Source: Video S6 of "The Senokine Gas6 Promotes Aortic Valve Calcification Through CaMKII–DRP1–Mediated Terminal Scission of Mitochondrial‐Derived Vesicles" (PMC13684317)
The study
The authors study calcific aortic valve disease using human valve tissue, cultured primary human valvular interstitial cells and mice. They ask whether mitochondrial-derived vesicles (small membrane vesicles that bud from mitochondria) play a part in calcification, and whether the secreted protein Gas6 affects how they are made or released.

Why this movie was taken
It is the knockdown half of a pair; the matching movie shows cells given control siRNA. The cell here was treated with siRNA against Gas6 and cultured in pro-osteogenic (calcification-inducing) medium. Mitochondria are stained with the live dye PKmito Deep Red, the only marker, shown here in cyan. It is a single-panel, close-up confocal time-lapse of a small part of one cell; the caption refers to donut-shaped mitochondria and vesicles budding from them. 24 frames, 25 s apart, clock printed from 0 to 575 s. Scale bar 1 µm.

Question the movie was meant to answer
When Gas6 is reduced, how do a mitochondrion and any bud on it behave over about ten minutes?

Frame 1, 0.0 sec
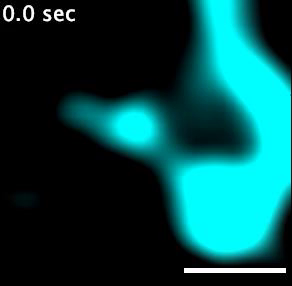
A valvular interstitial cell normally maintains the matrix of the aortic valve leaflet, but in pro-osteogenic medium it is pushed toward a calcifying, bone-like state. Its mitochondria constantly fuse, divide and are pulled along microtubules. They can also shed mitochondrial-derived vesicles, which in other cells carry selected, often oxidised, cargo to lysosomes or out of the cell. Here Gas6, a secreted ligand of the TAM receptors (Tyro3, Axl, Mer), has been knocked down, to test whether its loss changes how such buds form or detach.

At the start, the mitochondrion is a thick tubule that bends around a dye-poor pocket and ends in a swollen lobe nearly 1 µm wide. The pocket is probably cytoplasm inside an incomplete donut, since only faint signal lies across its open side. From the lobe's shoulder projects a knob roughly 0.4 µm across with a dimmer, tapering tip, joined to the parent by a weakly stained bridge. PKmito Deep Red labels the inner membrane, so the knob probably contains inner membrane. It appears attached, but blur could merge a bud with a separate neighbour. It also looks larger than typical vesicles (about 0.1 µm), so a pulled-out tubule or small mitochondrion remains possible.

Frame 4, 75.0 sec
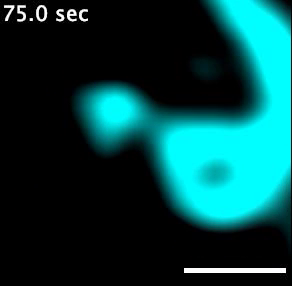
The swollen lobe now looks ring-like: a dim centre appears by 50 s and widens by 75 s, though dye persists within it. Donuts can form when a stressed mitochondrion curls and fuses with itself, or when its matrix swells. Here the centre opens within an already rounded lobe, with no ends seen meeting. The study's three-dimensional reconstruction, apparently of this same event, shows a small see-through hole from its earliest volumes, so a pre-existing hole, first hidden by saturated signal or by the lobe's tilt, is the likeliest reading. A thresholded surface could still exaggerate a dim internal compartment.

The faint signal across the open side of the bend shrinks to a small isolated patch by 75 s. The pocket is therefore more likely a bend in the tubule, with a thin or out-of-focus part nearby, than the inside of a second donut.

The knob draws in its tapering tip by 50 s, then extends a short lobe in another direction. It shifts mainly between 50 and 75 s, along with the parent lobe, and the dim bridge persists. That favours a tethered, flexible bud, probably pulled by the cytoskeleton, and there is no sign of release yet.

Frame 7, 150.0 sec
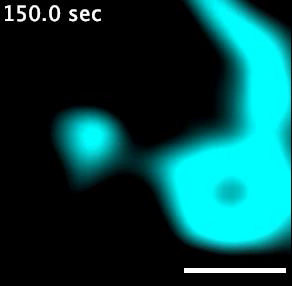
The knob now strains away from its parent mitochondrion, and the neck between them is being stretched thin. Until 125 s, the knob and lobe travelled together with nearly constant spacing and a clear bridge, as expected of a tethered bud. By 150 s, the knob has moved about 0.3 µm outward while the lobe stays almost still, leaving the bridge longer and much fainter.

A motor pulling the knob along a microtubule could do this, and a narrowed neck is where a scission machine such as Drp1 might act, but neither is visible here. The knob's core also dims, so some fading may reflect a shift in focus. Faint signal still spans the gap, so this is thinning, not proven release.

The ring-like lobe keeps its dim, dye-containing centre as it moves. The centre is largest near 100 s but does not keep growing, which favours a fairly stable donut or internal compartment over runaway swelling.

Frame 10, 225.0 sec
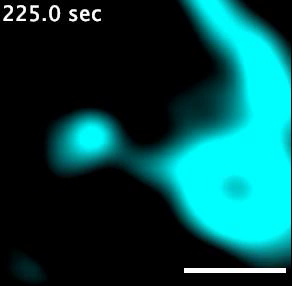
The bud stays tethered and its neck behaves elastically, so the thinning at 150 s was not the start of steady separation. By 175 s the knob has drawn back about 0.2 µm toward its parent mitochondrion, and the bridge is thicker and brighter. By 200 s the two are as far apart as before and the neck is thin again, yet at 225 s it still carries dye at nearly that full stretch. A continuous inner-membrane tubule under fluctuating motor or cytoskeletal pull would explain this, though focus shifts may add to the brightness changes. In COS-7 cells, most tubules pulled out of mitochondria are retrieved and only about a fifth are cut (PMC10998583), so drawing back is an ordinary outcome. No scission is visible.

The lobe's dim centre shrinks, then partly returns, more like a tilting or refocused compartment than progressive swelling. The faint signal inside the bend, undetectable at 150 s, returns beside the parent tubule and is strong at 225 s, so a thin or out-of-focus part of the mitochondrion probably lies there. A faint, separate body lies away from the bud at 225 s; similar ones were already present at 0–50 and 125 s, so it is not evidence that anything was shed from the bud, which is still attached.

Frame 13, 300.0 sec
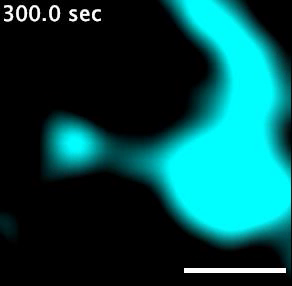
The bud remains tethered, and its neck now looks more like a persistent mitochondrial tubule than a constriction about to be cut. The neck is thinnest and faintest at 250 s, fills again at 275 s as the bud draws back about 0.1 µm toward the lobe, and by 300 s is an evenly stained bridge although the bud has moved out again. As the bridge evens out, the bud's bright core shrinks and its outer side flattens into a wedge. Inner-membrane material may be redistributing into the neck while the cytoskeleton pulls the bud's outer edge, but a small change in focus could look similar. No release is visible.

The parent lobe shifts and becomes more compact between 275 and 300 s. Its dim centre fades, returns, then disappears, just as the signal inside the bend recedes. This most likely reflects the lobe tilting or moving in depth, with saturated signal hiding a remaining hole; the study's three-dimensional reconstruction keeps an opening in the lobe over this part of the event, at times wide and at times barely open. Partial narrowing of the hole itself is therefore also possible. The faint distant body cannot be tracked reliably and is not evidence of a shed vesicle.

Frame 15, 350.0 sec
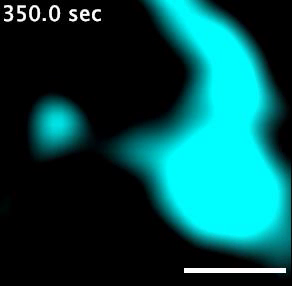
The bud's neck is pinched almost to nothing, with the narrowing concentrated at the bud's end. The evenly stained bridge at 300 s pinches beside the bud by 325 s. By 350 s only a trace of dye crosses that point, while a tapering stalk stays on the parent lobe. The bud rounds up from its wedge shape and sits roughly 0.15 µm farther from the lobe, consistent with stretching plus a local constriction.

Scission machinery could be tightening there, or tension alone could be thinning the tubule. The bud's core also dims and its outline shrinks to about 0.35 µm at half brightness, through loss of inner membrane or dye, or a small focus shift that would fade the neck too. The neck has refilled before, so release is unproven, but my reading of it as a persistent tubule rather than a cutting site is now less secure.

The parent lobe stays compact with no dim centre. Its signal is saturated, so this is no evidence that an existing hole has closed. The tubule above it drifts toward the bud's side, so the whole mitochondrion is still moving.

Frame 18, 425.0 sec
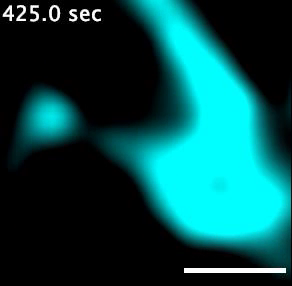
The bud seems to lose its connection to the parent mitochondrion and then show it again, so this interval does not show lasting release. Dye refills the pinched neck by 375 s. At 400 s an unstained gap of roughly 0.3 µm opens between a blunt stalk on the parent and the bud, which points back toward it; by 425 s a narrow, faint bridge spans the gap again.

A tether too thin to detect, or out of focus, is the likeliest explanation. The background is clipped to black, so weak dye in the neck would vanish. The study's three-dimensional reconstruction, apparently of this same event, keeps the bud joined in every volume shown, at its narrowest by a hair-thin thread, although its clock does not match these frames well enough to pick out 400 s. Scission followed by rapid refusion is therefore less likely, but not excluded between volumes.

The bud's core is brighter at 400 s just as its neck disappears, which fits the bud moving into better focus while the neck leaves it, and argues against steady loss of dye. Its outer side draws into a faint tail by 425 s, perhaps under cytoskeletal pull.

The parent tubule straightens as it drifts toward the bud's side. The lobe's tiny dim centre is visible at 375 and 425 s but not at 400 s, so changes in depth or tilt may affect both centre and neck.

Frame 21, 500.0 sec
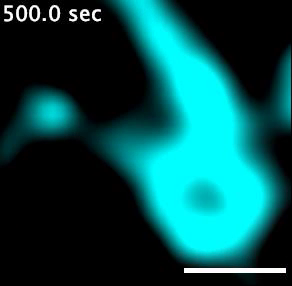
The bud remains tethered, and dye refills its neck by 450 s, as expected if a thin, intermittently visible tubule has joined it to the parent throughout. The neck thins again by 500 s, mainly beside the bud, while the bud hardly moves. Its outer tail lengthens, so the bud now resembles a swelling along a thin mitochondrial tubule, perhaps under pull from both sides, more than a vesicle ready to leave.

The parent lobe regains a ring-like form. Its centre is undetectable at 450 s and tiny at 475 s, then widens to about 0.4 µm by 500 s as the lobe shortens and rounds. A persistent hole revealed again by tilting fits well, though rapid reopening or swelling is possible. The centre still contains signal, probably blur from the surrounding ring, so this view alone does not prove a hole through the organelle.

Another mitochondrion enters beside the parent tubule by 450 s, with faint signal between them; blur cannot distinguish contact from fusion.

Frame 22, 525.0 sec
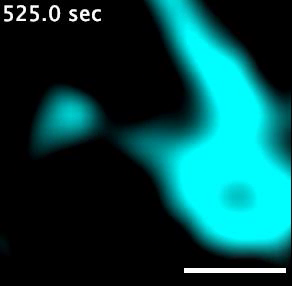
The bud still behaves as if it is tethered. The parent lobe moves about 0.3 µm away from the bud's side, and the bud follows by about 0.2 µm, with a thin trace of dye still crossing the pinch beside it. Drift of the whole cell could explain the shared motion, but not the extra 0.1 µm of separation, so the neck has probably stretched a little further. Tension or a scission machine could keep this point narrow; no release is visible.

The bud's long outer tail withdraws or leaves focus, leaving a short wedge with a more diffuse core. That weakens my 500 s reading of a swelling along a tubule pulled from both sides, since the outer pull may have been brief.

The lobe stays ring-like, and its dim centre narrows only slightly, from about 0.42 to 0.36 µm, while containing more signal. This argues against continued swelling and fits a persistent donut or compartment tilting as it moves, though partial closure is possible.

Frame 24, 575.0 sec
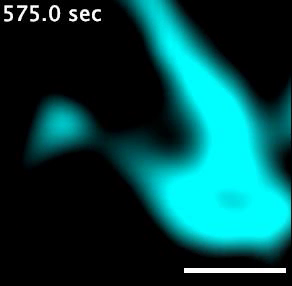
The bud ends the recording still tethered, and its neck recovers once more. By 550 s the lobe's shoulder reaches toward the bud, and dye refills the pinch as a faint, continuous bridge. By 575 s the neck has narrowed again beside the bud, but it is better stained than at 525 s, so the extra stretch I inferred then did not lead to separation. Bud, lobe and parent tubule also shift the same way between 550 and 575 s, which fits a connected organelle, although whole-cell drift would look similar.

The lobe's dim centre flattens and fills with signal, becoming a faint slit. A donut or internal compartment tilting or being squeezed fits better than progressive swelling, but partial closure remains possible.

Over about ten minutes this bud repeatedly stretches and recovers without release. The single-plane gap at 400 s was probably a tether out of focus or too faint, because the three-dimensional reconstruction shows the bud joined in every volume. In the study's control cell, by contrast, a bud on a ring-shaped mitochondrion is cleanly separate by 75 s and gone from view by 125 s. That fits stalled detachment after Gas6 loss, but one cell of each kind cannot establish the cause.

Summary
Mitochondria are pulled and remodelled by motors, fusion and fission, and in other cells they also shed small vesicles. In this Gas6-knockdown valvular interstitial cell, one mitochondrion carries a PKmito-stained bud about 0.45 µm across at the start, joined to a swollen lobe by a narrow neck from 0 s. The bud moves outward by 150 s, stretching and thinning the neck, which thickens again at 175 s and, after further thinning at 200 and 250 s, refills by 300 s. At 350 s the neck pinches beside the bud. At 400 s an unstained gap opens, but a faint bridge returns by 425 s and dye refills the neck by 450 s. The neck thins again at 500–525 s, partly recovers at 550 s and remains faintly stained at 575 s. Elastic tethering under fluctuating cytoskeletal pull probably explains this, although neither cytoskeleton nor scission proteins are visible; in COS-7 cells most pulled-out mitochondrial tubules are likewise retrieved rather than cut (PMC10998583). The lobe's dim centre appears by 50 s, is hidden at 300–350 s, reopens by 500 s and is a faint slit at 575 s, probably because a small donut hole tilts or narrows.

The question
With Gas6 reduced, this mitochondrion keeps one bud for about ten minutes without lasting release. The bud ends farther out than it began; its neck narrows repeatedly, yet is stained at 575 s. The gap at 400 s is the only candidate for separation, and it is probably a tether too faint or out of focus: in the study's three-dimensional reconstruction, apparently of this event, the bud stays joined in all 19 volumes shown, at the narrowest by a hair-thin thread. That reconstruction's clock does not match these frames exactly, so very brief scission and refusion is not fully excluded. It also shows a see-through hole in the lobe in most volumes, supporting a true but small donut. In the control cell, a bud on a ring-shaped mitochondrion is free by 75 s, so the pair fits stalled detachment. In a third cell, which overexpresses Gas6 and is treated with the DRP1 inhibitor Mdivi-1, buds also appear to separate and rejoin in single planes, so a gap in one frame is weak evidence of release. Bud formation was not recorded, the bud is larger than typical 70–150 nm vesicles (PMC9189329), and one cell per condition cannot establish Gas6 as the cause.

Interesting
1. The neck repeatedly narrows at the bud's end (350, 500, 525 and 575 s), while a broader stalk stays on the lobe. This could mark a stable constriction, such as stalled scission machinery or an organelle contact, or simply the thinnest part of a stretched tubule. Confidence is moderate for the position, low for the cause. Test: image Drp1, ER and an outer-membrane marker at super-resolution, with and without Drp1 inhibition.

2. The bud's bright outline narrows from about 0.45 to 0.3 µm and its core falls below saturation after 300 s, apart from a rebound at 400 s. The bud may lose inner membrane to the neck; focus and bleaching are alternatives, and the saturated parent cannot serve as a reference. The dye is a poor guide to membrane potential: a closely related one depends on it only partly (PMC9907107). Confidence is low. Test: unsaturated z-stacks comparing a potential-sensitive dye with a matrix protein, plus matrix photoactivation to test continuity.

3. The lobe's centre disappears and returns within tens of seconds, and the hole in the three-dimensional surface also varies from wide to barely open or closed. A persistent donut whose hole tilts or narrows fits better than steady swelling. Confidence is moderate. Test: fast, unsaturated three-dimensional imaging followed by correlative electron microscopy.

